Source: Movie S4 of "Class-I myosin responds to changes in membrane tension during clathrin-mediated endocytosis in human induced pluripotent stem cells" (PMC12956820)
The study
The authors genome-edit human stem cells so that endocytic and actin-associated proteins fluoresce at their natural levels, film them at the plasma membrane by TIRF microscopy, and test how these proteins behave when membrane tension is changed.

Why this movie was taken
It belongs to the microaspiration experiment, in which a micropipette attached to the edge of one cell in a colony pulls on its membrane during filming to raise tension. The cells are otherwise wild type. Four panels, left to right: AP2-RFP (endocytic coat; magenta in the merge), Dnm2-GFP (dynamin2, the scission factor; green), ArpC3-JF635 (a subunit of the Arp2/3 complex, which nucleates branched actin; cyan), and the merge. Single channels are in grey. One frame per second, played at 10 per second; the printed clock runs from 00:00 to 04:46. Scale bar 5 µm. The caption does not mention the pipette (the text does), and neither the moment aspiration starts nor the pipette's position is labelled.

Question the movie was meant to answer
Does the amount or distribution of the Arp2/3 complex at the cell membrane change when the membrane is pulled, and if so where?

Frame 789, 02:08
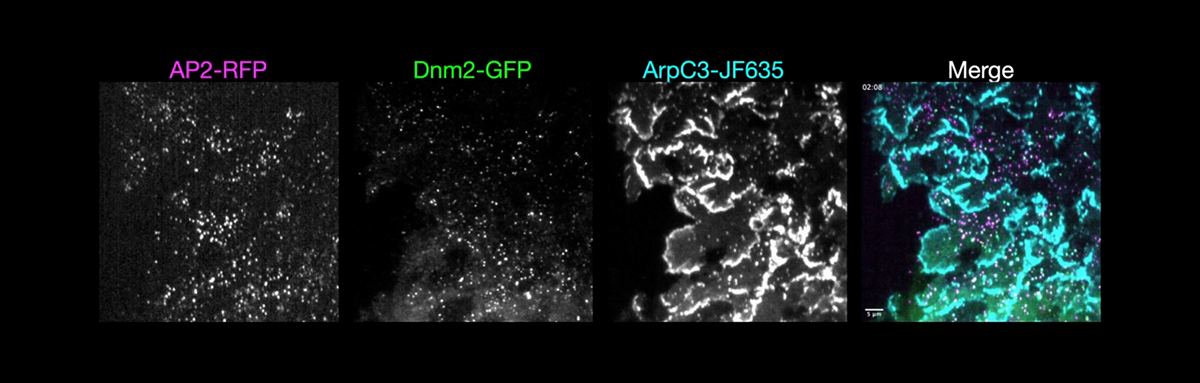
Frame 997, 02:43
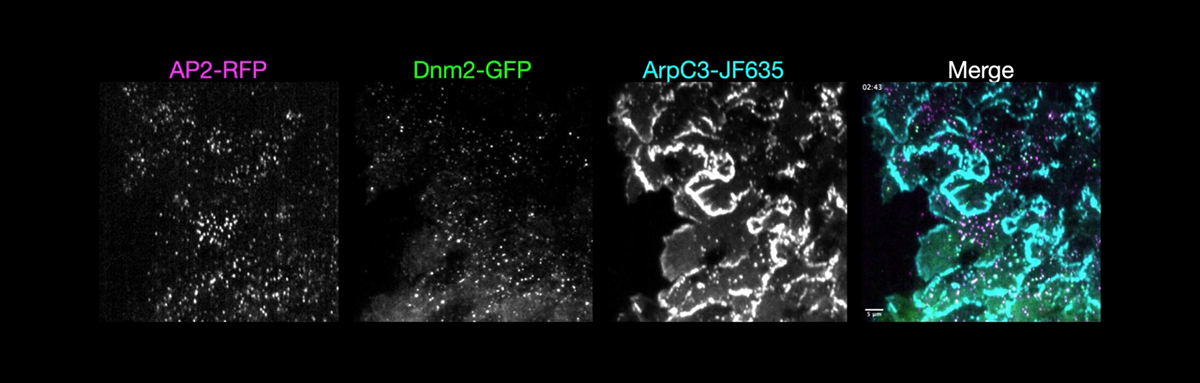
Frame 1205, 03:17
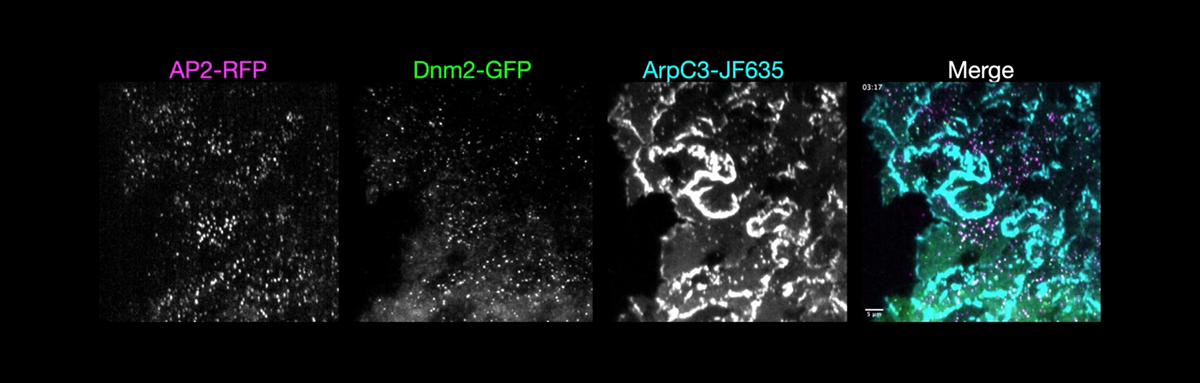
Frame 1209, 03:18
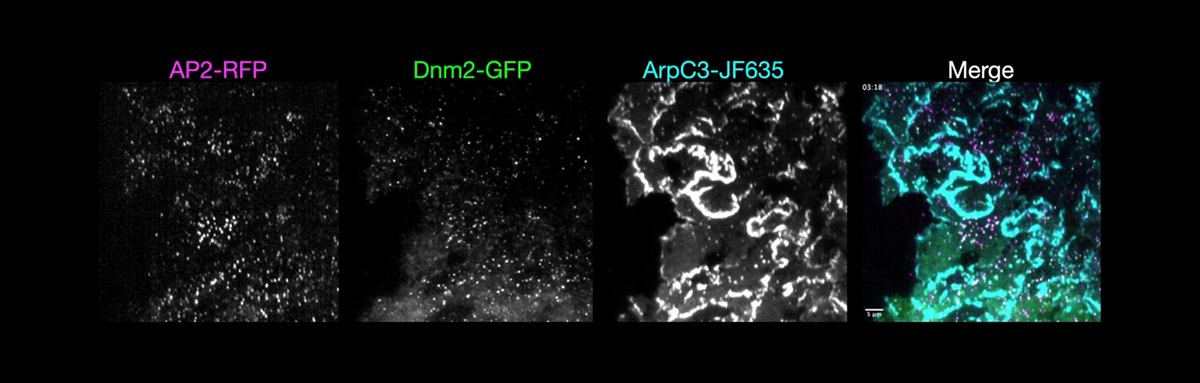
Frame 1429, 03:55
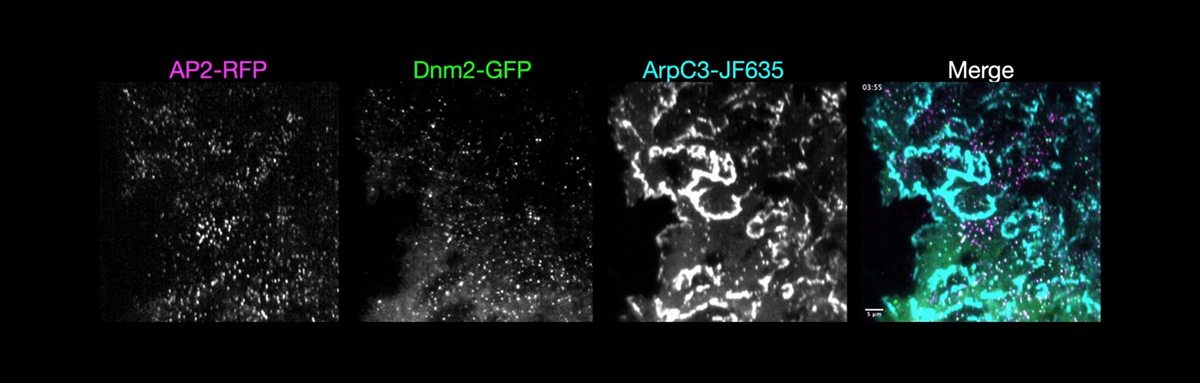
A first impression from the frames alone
The late protrusion starts at a coat left behind on the withdrawn margin. Seen: after the margin withdraws, an AP2 spot remains almost fixed at the future upper corner of the sheet from about 02:00. An ArpC3 focus appears at about that place by 03:07-03:17, while the rest of the rim fades. The corner later hooks out into the gap and the AP2 spot appears to lie inside the hook. Inference: a retained, glass-bound AP2 structure or the adhesion beside it may act as a foothold where branched actin restarts. Clathrin structures that act as adhesions are known from other cells, but this sequence is a single case and could be coincidence.

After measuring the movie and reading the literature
Left-behind coat is real; foothold unproven
When a pulled stem-cell edge withdrew, a few endocytic protein spots stayed fixed in place; branched actin later flared beside one of them, but as the last part of a wider stretch of edge that lit up, so the spot is not shown to start the new protrusion.

What cannot be tested comes first. There is no adhesion marker, no second ArpC3 movie under aspiration, and no perturbation of AP2. Everything below about cause is inference from one event in one cell.

The first half of the finding holds. The AP2 spot is a single object from 10 to 280 s. Its movement is the drift of the field, and its y spacing from a second retained spot varies by about 0.05 um. It begins just inside the margin. By ArpC3 it lies outside the sheet from about 100 to 190 s and is overrun near 195 s. Dnm2 haze still reaches it, so a thin remnant of membrane is likely. Three spots are retained in this gap. In the other aspiration movie, S5, several AP2 spots also outlast the withdrawing sheet, then fade.

The second half, that protrusion starts at the coat, is not supported. The rim was already continuous at 120 s and the corner was already advancing. A fine kymograph shows a band 3.5-4.2 um away peaking near 161 s, then a stretch 3.0-1.5 um away brightening almost together at 171-174 s. The corner nearest the spot rises last, at 179 s, and peaks at 192 s. I first described this as a band sliding along the rim; it is better described as hand-over between neighbouring stretches. The simplest account is ordinary rim activity that lasts longest at an existing corner and grows over a spot lying ahead of it.

Several measurements go the other way. A faint corner focus is present from 156 s, before the main rise. Counting each ArpC3 gain once, 3 of 34 events begin within five pixels of a gap or edge AP2 spot, against 1.3 expected. That is not distinguishable from chance, but two of the three are at the two retained spots that the sheet overran. On the other side, an equally bright restart on the same sheet begins 18.7 px from any such spot, and in S5 no Myo1E-rich protrusion starts at the retained spots, though Myo1E is only a stand-in.

So the spot may hold or focus activity; one event cannot say. The pipette and a bleb-like body at this margin may also have shaped the corner.

The source paper plots only whole-cell ArpC3 (Fig. 3B; Fig. S3A), and I found no passage on retained coats. The nearest paper opened shows integrin retraction fibres being reused on respreading, with hardly any AP2. What is left as new is small: AP2 spots outlasting an aspirated margin.

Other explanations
1. AP2 or its adhesion triggers restart (~12%). For: gain beside both overrun spots (2 of 2), weak early corner focus, timing of overrun. Against: broad rise away from P precedes the corner peak; a strong restart without AP2; 3 of 34 is not distinguishable from chance; S5 spots fade with no Myo1E-rich restart.

2. P does not trigger but holds or focuses rim activity (~15%). For: activity lasts longest and condenses ~1 um from P. Against: n=1, no adhesion marker.

3. Clean lateral wave (low, ~10%, overlaps the best account). For: centroid moves 119 to 146 deg. Against: near-synchronous rise at 124-142 deg and a jump of the peak from 126 to 145 deg.

4. Pipette or bleb shaped the corner (~15%, not exclusive). Fig. 3A puts the tip and a round bleb-like body at this margin; my mapping is too rough to assign.

5. Different spots, drift or misregistration: rejected.

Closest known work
Nearest: PMC10920918 (opened, passages): alphaVbeta5 retraction fibres left by migrating cells recruit paxillin when the cell respreads over them; those fibres show hardly any AP2. Same: a retained structure is re-covered. Differs: integrin not AP2, no Arp2/3. Left as new: only AP2 spots outlasting an aspirated margin in stem cells, a small descriptive point.

PMC10431708 (opened, passages): cancer cells grip fibroblast beta5-integrin tracks with AP2 structures. Differs: the AP2 belongs to the following cell.

PMC3914813 (opened, passages): transient and laterally travelling lamellipodia. Same: transient rim activity. Differs: model, no aspiration.

PMC6148028, PMC10225744 (search listing only): clathrin/alphavbeta5 adhesions.

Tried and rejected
My own 'band slid along the rim' reading was narrowed after the fine kymograph. The 85-focus test (5.9% v 4.2% within 5 px, medians 20.6 v 22.8 px) repeated the same sites, so it was replaced by 34 linked events. Lag correlation between rim angles gave inconsistent lags (1, 2, 2, 10, and 20 s at the search limit): no wave speed claimed. Edge advance near v far from AP2 (0.49 v 0.45 px per 18 s) changed sign over time: no effect. Mean rim ArpC3 was higher near AP2 spots, 161 v 141, but its 18-s gain was lower, -1.5 v +7.0. Automatic tracking of Q backwards hopped spots; Q is used from 130 s. Gap masks leak before ~120 s in S4 and in S5, so S5 rests on local measurements.

